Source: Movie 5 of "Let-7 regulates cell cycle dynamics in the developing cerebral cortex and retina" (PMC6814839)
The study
The authors map let-7 in the embryonic mouse nervous system, and raise or lower its level in cultured cells to test whether it affects the cell cycle.

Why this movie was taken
It is one of three example movies (control, let-7 knockdown, let-7 overexpression) used to time cell cycle phases in single live cells. This one is the overexpression condition: HER10 cells, an immortalized human embryonic retinoblast line, stably carrying the FUCCI reporter and transfected with a let-7 mimic. Red is Cdt1-RFP, present in G1; green is Geminin-GFP, which turns on at entry into S phase and marks S/G2/M; cells with both look yellow. SiR-DNA labels DNA (apparently the grey-white signal). Transfected and untransfected cells cannot be told apart. Arrows added by the authors point to the followed cell. Spinning disk confocal, one frame every 7 min; the printed clock (h:min) runs from 00:00 to 33:43. Scale not given.

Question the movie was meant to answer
How long does the followed cell spend in the Geminin-GFP-positive (S/G2/M) part of its cycle when let-7 is raised?

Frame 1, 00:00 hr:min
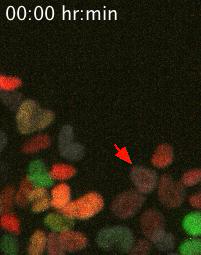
These retinoblast-derived cells carry a readout of the protein destruction that drives the cell cycle. In G1, APC/C-Cdh1 ubiquitin ligase destroys Geminin while Cdt1, which helps load helicases at replication origins, accumulates. At S-phase entry APC/C-Cdh1 shuts off, so Geminin-GFP builds up, while SCF-Skp2 ligase clears Cdt1-RFP; Geminin then falls as the cell divides. A cell's Geminin-positive time therefore approximates S, G2 and M together. In other systems let-7 represses cyclins, CDKs and growth regulators such as Cdc25A, Ras and Myc, so raising it could slow G1 exit or stretch the later phases; one followed cell will test the second possibility.

The population is now asynchronous: at the edge of an open, cell-free area, some nuclei hold mostly Cdt1-RFP, a few mostly Geminin-GFP, and several hold both, as expected around the G1/S transition. The arrowed cell has an intact interphase nucleus with weak Cdt1-RFP over its DNA stain and no clear Geminin-GFP, so it is probably in G1, and its S/G2/M clock has not visibly started. Its faintness could mean early G1 or simply low reporter expression, since neighbours differ widely in brightness. Whether it took up the let-7 mimic cannot be seen.

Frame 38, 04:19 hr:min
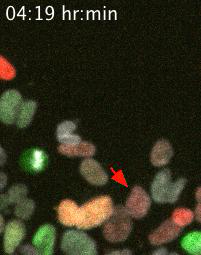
The followed cell is still in G1, more than four hours into the recording. Its Cdt1-RFP has risen by about two-thirds, as G1 accumulation would give, and no Geminin-GFP is detectable. APC/C-Cdh1 is therefore probably still active, and its S/G2/M clock has not started. The DNA stain also brightens across the field in the first half hour, probably from dye uptake, so overall nuclear brightness is a poor guide to Cdt1 level.

Neighbours show the switch this cell has yet to make: a bright Cdt1-RFP nucleus shifts to a weak mixed signal, and a bilobed nucleus farther off becomes mainly Geminin-positive, as SCF-Skp2 clearance at S-phase entry would produce.

Mitosis also runs, not always normally. A Geminin-positive cell at the edge of view condenses by 00:28 and holds a three-armed chromosome figure from 00:35 to 01:17; by 01:24 three masses have parted and the reporter then disappears, as a tripolar spindle would do. Another enters mitosis at 03:44 and has a metaphase plate by 04:05, with Geminin-GFP spread around it after nuclear envelope breakdown. Whether either took up mimic is unknown.

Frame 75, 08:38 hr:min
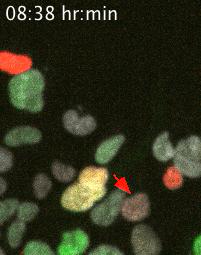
The followed cell is starting to leave G1. Its Cdt1-RFP, steady from about 04:00 to 07:00, falls from about 07:15 and has lost almost half its level by 08:38, as SCF-Skp2 clearance would produce. Geminin-GFP is at most a trace, hard to separate from haze around bright neighbours, so the visible start of its S/G2/M clock lags behind the Cdt1 fall. G1 lasted at least 7 h here, which would fit let-7 restraining S-phase entry, but the cell's birth was not seen and its uptake of mimic is unknown.

Several neighbours cross G1/S too. The weakly mixed nucleus becomes Geminin-positive by 05:43, and the cell touching the followed one loses Cdt1-RFP and gains Geminin-GFP. The brightest double-positive nuclei shift more slowly, probably because heavy reporter expression takes longer to clear.

The metaphase cell shows the other end of the clock. Its plate is intact at 05:01; at 05:08 the sister chromosomes have parted while Geminin-GFP is still strong, and at 05:15 almost none remains. Reporter loss therefore completes just after anaphase begins. By 08:38 the daughters show only a faint hint of Cdt1-RFP, so early G1 is nearly dark with this reporter.

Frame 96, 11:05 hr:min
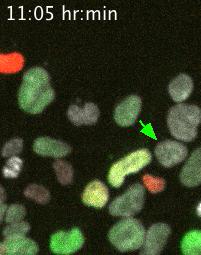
The followed cell completes its exit from G1. Its Cdt1-RFP, already about half lost, falls to zero by about 11:00, and a faint Geminin-GFP tint climbs steadily to be clear by 11:05; a nearby reporter-free nucleus stays flat. This order fits SCF-Skp2 clearing Cdt1-RFP while Geminin, no longer destroyed by APC/C-Cdh1, accumulates slowly from near zero. The authors change their arrow at 08:52, apparently placing the start of S/G2/M there. Because Cdt1 began to fall near 07:15 and Geminin is clear only later, that start is uncertain by one and a half to two hours in either direction.

The bright double-positive pair also shifts further toward Geminin and separates into two distinct nuclei, one ahead of the other. What are probably the two daughters born at 05:08 now show clearer Cdt1-RFP, as expected when G1 advances. The small, strongly Cdt1-positive nucleus passing the followed cell has not switched, so the timing is set cell by cell.

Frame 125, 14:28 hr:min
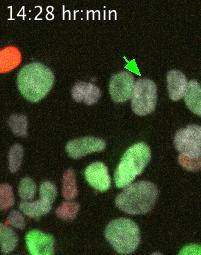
The followed cell is now about 5.5 h past the authors' apparent S-phase start and still in interphase, probably S: its DNA is uncondensed and Cdt1-RFP is absent. Its Geminin-GFP is weak but climbing, up by about half since 11:05 while its nucleus has grown by about a fifth. Geminin is therefore still accumulating, as expected with APC/C-Cdh1 off, and the faintness probably reflects low reporter expression. The cell stays motile, its nucleus deforming as it settles against a brighter Geminin-positive neighbour.

Neighbours show how fast the switch can finish. Both bright double-positive nuclei lose most remaining Cdt1-RFP between about 11:40 and 13:53, the elongated one first, so clearance continues even from high reporter levels. The small Cdt1-positive nucleus that had not switched now dims toward a mixed signal, probably nearing S phase. The probable 05:08 daughters gain Cdt1-RFP, deepening G1. Another cell, condensed since about 10:16, splits its chromosomes into two masses at 12:15. It carries no detectable Geminin-GFP even before anaphase, so some cells here lack visible reporter and a dark nucleus need not be in G1.

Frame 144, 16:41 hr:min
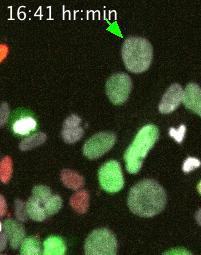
The followed cell remains in interphase about 7.7 h after the authors' apparent S-phase start, probably in S or G2. Its DNA is uncondensed and its Geminin-GFP continues to rise slowly, consistent with APC/C-Cdh1 staying off. It leaves its Geminin-positive neighbour for open space, and its nucleus becomes rounder and larger; DNA replication may contribute, but so may release from crowding.

Two other cells show how abruptly this phase ends. A large Geminin-positive nucleus is smooth at 15:10; by 15:38 its chromatin is condensing and Geminin-GFP reaches the cytoplasm, suggesting envelope breakdown. It is still before anaphase at 16:41, with Geminin-GFP around its chromosomes. A second cell condenses by 15:38, has a plate at 15:52 and separates its chromosomes by 16:34. It carried only a trace of Geminin-GFP, which supports low reporter expression as an explanation for the followed cell's faintness.

Elsewhere, Geminin-positive nuclear bodies that had looked separate join into a C shape by 15:24 and a compact lobed cluster by 16:13, moving as one. They are probably lobes or several nuclei of a single cell, as an earlier failed division could leave.

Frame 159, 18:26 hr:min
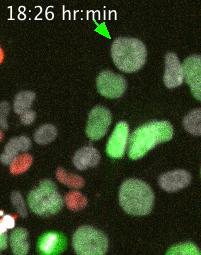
The followed cell is still in S or G2, now about 9.3 h past the authors' apparent S-phase start. Its chromatin is uncondensed, and its nucleus has grown rounder and a little larger while keeping a weak Geminin-GFP tint. Continued DNA replication or flattening of the cell in open space could each explain the size, so growth alone does not place it in G2.

The cell that began condensing by 15:38 completes the clock this one is still running. It turns its plate but keeps Geminin-GFP through 17:30, then separates its chromosomes by 17:51 with only a trace of reporter left, as expected when APC/C is activated at anaphase. Its mitosis lasted about two hours, against roughly one for the second cell. By 18:12 its daughters have decondensed, lobed nuclei without visible Geminin-GFP; the second cell's daughters had decondensed by 17:02. Another strongly Geminin-positive cell releases reporter into its cytoplasm by 17:51 and has a plate-like chromosome mass by 18:26.

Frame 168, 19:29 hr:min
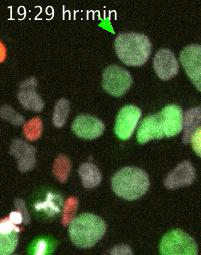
The followed cell is still in S or G2, now about 10.6 h past the authors' apparent S-phase start. Its chromatin stays smooth and its Geminin-GFP keeps rising slowly, so APC/C probably remains off and mitosis has not begun.

The cell with the lobed, clustered nucleus enters mitosis as a single unit, confirming that its lobes share one cell. Its chromatin, already coarse at 18:26, breaks into clumps by 18:40; by 18:47 Geminin-GFP has thinned outward, suggesting envelope breakdown. The chromosomes gather into a three-armed figure by 19:08 that persists at 19:29. This suggests a tripolar spindle. In other work, cells made binucleate keep extra centrosomes and often divide multipolarly (PMC3208627), so an earlier failed division is a plausible origin here; nothing ties it to let-7.

The cell with a plate at 18:26 still holds it an hour later with Geminin-GFP around it, as expected if the spindle checkpoint is restraining APC/C. The larger of the two brightest Geminin-positive nuclei develops a waist, but its uncondensed chromatin and retained reporter indicate nuclear deformation, not division.

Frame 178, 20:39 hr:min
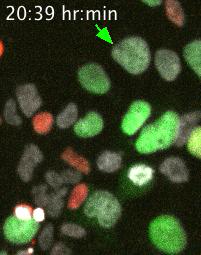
The followed cell is still in S or G2, about 11.7 h past the authors' apparent S-phase start: its nucleus shifts shape, but its chromatin stays uncondensed and its Geminin-GFP weak.

The three-armed mitosis proves multipolar. The figure persists at 19:43 and loosens at 19:50 with Geminin-GFP still present. At 19:57 the reporter is gone and four compact masses lie apart, one smaller than the rest; by 20:11 they form three nuclear groups that become lobed. Extra spindle poles, with some chromosomes left between them, would produce this, and APC/C evidently still cleared the reporter. The neighbouring plate, held for over an hour, parts at 19:36 with Geminin-GFP still strong and loses most of it by 19:50.

Another Geminin-positive cell, smooth at 19:29, has clumped chromosomes by 19:43, stragglers beside a forming plate at 19:50 and a tight plate by 20:04. The plate then turns, appearing as a ring at 20:39, probably the same plate seen face-on, since Geminin-GFP still surrounds it. Nearby, a notched nucleus now leaks Geminin-GFP into its cytoplasm, suggesting envelope breakdown. The waisted nucleus becomes a single oval, confirming deformation.

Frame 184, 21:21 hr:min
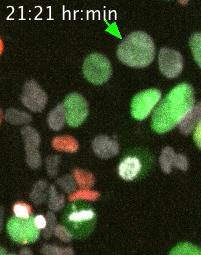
The followed cell remains in S or G2, about 12.3 h past the authors' apparent S-phase start. Its nucleus is rounder, but the chromatin stays smooth and Geminin-GFP weak, so mitosis has not begun.

The notched neighbour confirms that its reporter leak marked mitotic entry. Its chromosomes form a clumped ring by 20:46, gather by 20:53 and make a narrow plate by 21:00, quick work for the spindle. A small chromosome-like mass still lies off the plate at 21:21. Geminin-GFP stays in the cytoplasm, consistent with an unattached chromosome keeping the spindle checkpoint on and APC/C-Cdc20 restrained.

The other mitotic cell has stalled longer: over an hour after its tight plate formed, its chromosome mass still alternates between oval and round outlines and shifts off-centre while Geminin-GFP persists. A rocking, poorly anchored spindle could explain this, as could incomplete attachment. Elsewhere, a Geminin-negative nucleus becomes bilobed without condensing, so this is probably deformation rather than mitosis.

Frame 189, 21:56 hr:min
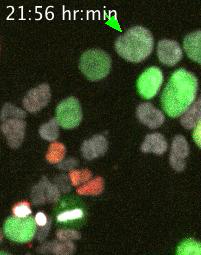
The stalled mitotic cell finally satisfies its spindle checkpoint and divides, about 90 minutes after its tight plate formed. Its round chromosome mass turns to a thick bar by 21:28 with Geminin-GFP still around it, which supports a rocking plate. By 21:35 two similar-sized chromosome masses have parted with only a trace of reporter between them, and by 21:42 almost none remains, as expected if APC/C-Cdc20 destroys Geminin along with securin, the protein that restrains separase. The daughters are decondensing by 21:49 and have larger, lobed, Geminin-negative nuclei by 21:56, so exit is far faster than the wait before it.

The other mitotic cell still holds its plate and Geminin-GFP after nearly an hour. Its small off-plate mass stays distinct through 21:42 and is only faint by 21:56, so late-attaching chromosomes could still be keeping the checkpoint on. The bilobed Geminin-negative nucleus becomes a single oval, confirming deformation.

The followed cell remains in S or G2, about 13 h past its apparent S-phase start: its chromatin stays uncondensed and its weak Geminin-GFP persists.

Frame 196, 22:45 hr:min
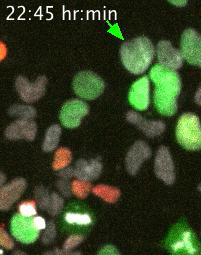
The followed cell is still in S or G2, about 13.6 h past its apparent S-phase start. Its chromatin looks slightly uneven at 22:45 but is not clearly condensed, and its weak Geminin-GFP stays nuclear, so the envelope is probably intact.

The held mitosis remains in metaphase about 1 h 45 min after its plate formed. Its plate rocks one way, then the other, showing that the spindle is mobile, while persistent Geminin-GFP suggests that APC/C-Cdc20 is still restrained. No off-plate chromosome is evident now, so the cause of the delay is unclear.

Another strongly Geminin-positive cell has entered mitosis: reporter spreads beyond its nucleus around 22:03, and condensed chromosomes are clear by 22:24. By 22:45 they form a branched figure in a still-angular, incompletely rounded cell; this could be unfinished alignment or another multipolar spindle.

Several interphase nuclei bend or become notched without condensing. One weakly Cdt1-positive nucleus folds into a V, probably under cytoskeletal forces or crowding.

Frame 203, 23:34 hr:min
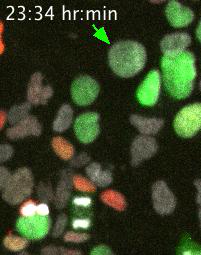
The long-held mitosis finally enters anaphase, so its checkpoint must have released APC/C-Cdc20. The plate keeps rocking, with Geminin-GFP around it, through 23:27. One frame later two compact, evenly matched chromosome masses have parted with only faint reporter between them. Metaphase lasted about 2.5 h, yet sister separation took under 7 min, the switch-like behaviour expected when separase is freed abruptly. No lagging chromosome is evident, so the delay probably ended with proper attachment, though its cause and any link to let-7 remain unknown.

The cell with the branched chromosome figure stays partly in view at the edge. Its chromosomes keep three clear arms at 22:59 and again at 23:20, with Geminin-GFP throughout the cell. A shape that lasts over half an hour is more likely a tripolar spindle than unfinished alignment, and the checkpoint is evidently still on.

The followed cell is still in S or G2, about 14.7 h past its apparent S-phase start. Its nucleus dents against its Geminin-positive neighbour around 23:06, then becomes nearly circular as they separate. Its chromatin is smooth again, so the unevenness at 22:45 was not early condensation.

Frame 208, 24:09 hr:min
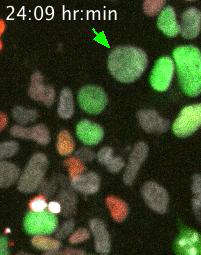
The cell that spent so long in metaphase now completes mitotic exit quickly. Its chromosome masses move farther apart by 23:41 as the last visible Geminin-GFP disappears between them. By 23:48 both are broader and dimmer, as chromatin decondenses, and by 24:09 the daughters have large, Geminin-negative nuclei, one lobed and one elongated. The roughly 2.5 h delay therefore lay before anaphase: once the checkpoint released APC/C, Geminin destruction, chromosome separation and nuclear reassembly probably proceeded normally.

The mitotic cell with the three-armed figure is still at the edge of view. At 24:09 three separate chromosome clumps lie within undiminished Geminin-GFP, about two hours after it entered mitosis. The chromosomes have not aligned on one plate, which fits a multipolar spindle or poor attachment holding the checkpoint on and APC/C-Cdc20 off.

The followed cell remains in S or G2, about 15.3 h past its apparent S-phase start. Its nucleus flattens slightly beside its Geminin-positive neighbour, but its chromatin stays smooth and its Geminin-GFP weak and nuclear.

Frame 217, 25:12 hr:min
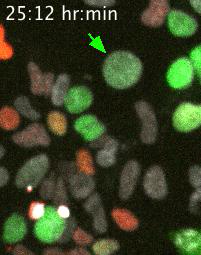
The followed cell is still in S or G2, about 16.3 h past its apparent S-phase start. Its nucleus is nearly circular as its bright Geminin-positive neighbour moves away, and its chromatin stays uncondensed. Its nucleus is now about twice its G1 area, and its nuclear Geminin-GFP, though faint beside its neighbours, is several times its level at S-phase entry. The cell may be in late S or G2, but this reporter cannot separate the two.

The cell that entered mitosis around 22:03 is still there about three hours later, its Geminin-GFP undiminished, so APC/C-Cdc20 stays restrained. Its three chromosome clumps persist at 24:30, but by 25:12 they are breaking into several scattered lumps. In other human cells, chromatids scatter when metaphase is held for long (PMC3149067), and a multipolar spindle could pull chromosomes apart in the same way.

Other cells are moving through G1/S. An elongated, weakly mixed nucleus loses its Cdt1-RFP tint and becomes faintly Geminin-positive, while a brighter mixed nucleus beside the Geminin-positive pair shifts modestly toward Geminin. The lower Geminin-positive nucleus of the pair creases without condensing, so this is probably deformation.

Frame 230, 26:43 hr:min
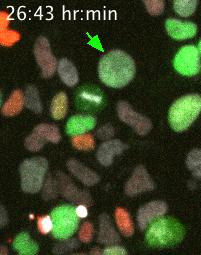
A Geminin-positive neighbour of the followed cell enters mitosis and quickly builds a metaphase plate. Its nucleus is still bright at 25:54; at 26:01 Geminin-GFP abruptly thins, as expected at nuclear envelope breakdown, and by 26:08 the chromosomes are clumped. They form a narrow bar by 26:29, so the spindle captured and aligned them within about 30 minutes. Persistent Geminin-GFP at 26:43 indicates that APC/C-Cdc20 has not yet triggered anaphase.

The arrested mitotic cell moves more fully into view, still with cell-wide Geminin-GFP more than 4.5 h after entry. Its chromosomes now form a broad field of dim, scattered lumps with no plate or separate arms. Chromatid scattering during arrest would look like this; decondensation or focus could contribute.

The mixed nucleus beside the pair shifts further toward Geminin, continuing G1/S. The followed cell remains in S or G2, about 17.8 h past its apparent S-phase start, with smooth chromatin and weak, nuclear Geminin-GFP that is still rising.

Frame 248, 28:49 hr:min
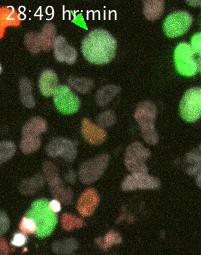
The followed cell's neighbour completes mitosis, while the followed cell stays in S or G2, about 20 h past its apparent S-phase start: its chromatin is smooth, its Geminin-GFP nuclear and slightly stronger. The neighbour's plate turns but keeps Geminin-GFP through 28:00. At 28:07 its sister chromosomes have parted while reporter lingers between them, and by 28:14 two small Geminin-negative masses remain, so APC/C acted about 95 minutes after the plate formed.

The long-arrested cell exits less cleanly, about six hours after entering mitosis. It is round with Geminin-GFP around a chromosome mass at 28:07, stretches at 28:14, and by 28:28 its DNA lies in several unequal pieces that move apart as the reporter vanishes. By 28:49 lumpy remnants with a Cdt1-RFP-like tint lie there. Multipolar or failed segregation, slippage or death could each explain this.

A Geminin-positive cell at the edge condenses by 27:18, has a plate by 27:32 and still held it when last seen, at 28:21. The mixed nucleus shifts further toward Geminin, and a Cdt1-RFP nucleus nearby becomes mixed, probably approaching S phase.

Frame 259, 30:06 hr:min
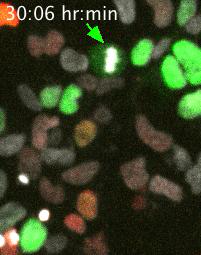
The followed cell has finally entered mitosis, ending an S plus G2 of about 20.5 h from the authors' apparent start, uncertain by up to two hours. Its chromatin is smooth at 29:03, grainy by 29:17 and clumped by 29:24, as condensin and CDK1-cyclin B activity would produce. Geminin-GFP also thins from the nucleus and appears faintly around it by 29:24, then lies throughout the cell by 29:38, marking nuclear envelope breakdown. The chromosomes form a bent mass at 29:38 and a straight plate by 29:52, so congression took under half an hour. Geminin-GFP persists around the plate at 30:06, so APC/C-Cdc20 has not yet triggered anaphase and the clock still runs. The delay lay before mitosis, but one cell of unknown mimic status cannot tie it to let-7.

At the edge of view, a condensed cell, probably the one with a plate at 27:32, has chromosomes with a little Geminin-GFP at 29:17 and two separated, reporter-free masses at 29:24. Its metaphase then lasted nearly two hours. Its daughters decondense by 29:38. The mixed nucleus of the pair becomes mainly Geminin-positive, completing its G1/S switch.

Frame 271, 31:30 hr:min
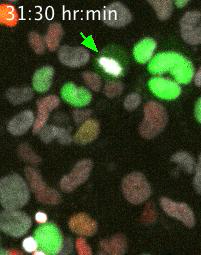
The followed cell is held in metaphase, its spindle checkpoint probably still restraining APC/C-Cdc20 about 1 h 40 min after the plate formed. Geminin-GFP persists throughout its cytoplasm, and no sister separation is visible. The plate stays tight while it tilts only slightly until 30:48, then swings through nearly a right angle by 31:16 and partly back by 31:30, sitting off-centre in the cell. The chromosomes therefore look congressed but the spindle is mobile, perhaps weakly anchored to the cortex; a few unattached kinetochores too small to see could maintain the arrest. Its Geminin-positive time is now about 22.4 h, roughly two of them in mitosis. Neighbours showed similar delays, so this need not be a let-7 effect.

Elsewhere, a condensed chromosome mass at the edge of view gives way by 31:16 to two bright Geminin-negative nuclei, probably its daughters, which then enlarge. A mixed nucleus shifts toward Geminin as Cdt1-RFP fades, continuing G1/S. A bilobed Cdt1-RFP nucleus resolves into two uncondensed nuclei, probably adjacent G1 cells moving apart.

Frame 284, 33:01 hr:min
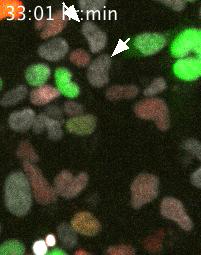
The followed cell divides, closing its Geminin-positive clock at about 23.3 h from the authors' mark: roughly 20.5 h of S plus G2 and 2.7 h of mitosis, with the start uncertain by up to two hours either way. Its plate is intact at 31:58. At 32:05 two chromosome masses have just parted while Geminin-GFP still fills the cytoplasm, and at 32:12 they lie well apart and the reporter is essentially gone, as expected when APC/C-Cdc20 destroys securin and Geminin together after about 2 h 15 min in metaphase. By 32:33 both daughters have decondensed, Geminin-negative nuclei, still without clear Cdt1-RFP at 33:01, as in early G1. The long phase fits let-7 slowing S/G2, but needs comparison with many control cells because mimic uptake is unknown.

A Geminin-positive neighbour is probably entering mitosis: its nucleus becomes grainy from 31:58, and by 33:01 it has dimmed as reporter leaks into the cytoplasm, suggesting envelope breakdown. The mixed nucleus near the followed cell shifts further toward Geminin, continuing G1/S.

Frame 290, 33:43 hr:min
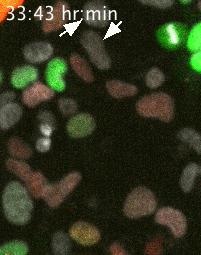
The followed cell's daughters stay in early G1 about 1.5 h after division: their nuclei are uncondensed and Geminin-negative, one stretching out as they move apart, with no clear Cdt1-RFP yet. APC/C-Cdh1 is probably keeping Geminin low while Cdt1 reporter rebuilds slowly. The final Geminin-positive time remains about 23 h; the movie alone cannot assign it to let-7.

The neighbour's reporter leak is confirmed as mitotic entry. Its chromosomes are clumped by 33:15, form a rough plate by 33:22 and a tight one by 33:36, so alignment took roughly half an hour. The cell rounds up, and Geminin-GFP around the plate at 33:43 shows that APC/C-Cdc20 has not yet triggered anaphase.

A lobed, Geminin-negative nucleus brightens by 33:36 and becomes two compact, very bright bodies by 33:43. No plate appears at this frame rate, so apoptotic chromatin collapse is likelier than division, though an unusually fast mitosis cannot be excluded.

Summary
These cells use timed protein destruction to drive the cycle, and FUCCI reports it. SCF-Skp2 clears Cdt1 at S-phase entry, and APC/C destroys Geminin at anaphase and keeps it low through G1. The followed cell's Cdt1-RFP rose until about 05:30, fell from about 07:15, and was gone by about 11:00, while a faint Geminin-GFP tint emerged. The authors turn their arrow at 08:52, midway through this switch. The cell then stayed in S or G2 for about 20.5 h: its Geminin rose slowly throughout, its nucleus roughly doubled in area, and its chromatin stayed smooth. It condensed from 29:17, and Geminin-GFP filled the cell by 29:38, after envelope breakdown. A plate formed by 29:52 and rocked. At 32:05 its sister chromosomes had parted, and at 32:12 Geminin-GFP was essentially gone. At 33:43 both daughters were Geminin-negative, as in early G1. Meanwhile neighbours crossed G1/S and divided, several after long or multipolar mitoses, so the population kept cycling asynchronously.

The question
The followed cell spent about 23.3 h Geminin-positive by the authors' arrows (08:52 to 32:12): roughly 20.5 h in S plus G2 and 2.7 h in mitosis. The end is sharp; the start is soft. Counting from the first fall of Cdt1 gives about 25 h, and from clear Geminin about 21 h. Two other FUCCI example movies of the study, Movies 3 and 4, mark 17.3 h and 10.7 h in the same way, with mitoses of about 50 and 35 min. Their order suggests control and knockdown, but their labels could not be confirmed. The ranking fits let-7 lengthening S/G2/M, yet three single cells, one of unknown mimic status, cannot establish it; many timed cells per condition are needed.

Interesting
1. Several cells held rocking plates for 1.5 to 2.5 h (e.g. 21:00–23:34), suggesting checkpoint delay or weak spindle anchoring. The delay is clear; its cause is not, and a cell in Movie 3 is also held condensed for over five hours, so long mitoses are not special to this movie. SiR-DNA can cause DNA damage and G2 arrest (PMC5962532), which could inflate S/G2; another study saw normal congression with it but faulty anaphases (PMC10509460). Vary dye and light, label kinetochores and spindles, and inhibit Mps1.

2. At least two divisions were multipolar: one three-armed figure split three ways at 01:24, and another (19:08) gave four masses at 19:57 that formed three nuclear groups. The second came from a cell whose lobed or multiple nuclei had clustered since 13:11, so an earlier failed division with extra centrosomes is likely. A third three-armed figure (22:45–23:20) stayed in mitosis about six hours and broke into unequal pieces. I am confident of the multipolarity, not of any link to let-7. Count centrosomes and chromosomes with and without tagged mimic.

3. Compact, DNA-dense bodies, some with a Cdt1-RFP-like rim, are near the view's edge from about 15:30 and lie against one large Geminin-positive cell from about 20:00 to 32:00, without that cell visibly dividing. They may be apoptotic remnants adhering to or being engulfed by it. A similar body sits beside a Geminin-positive cell in Movie 3. Confidence is low to moderate. Test with a caspase-3 reporter, a membrane marker and z-stacks.

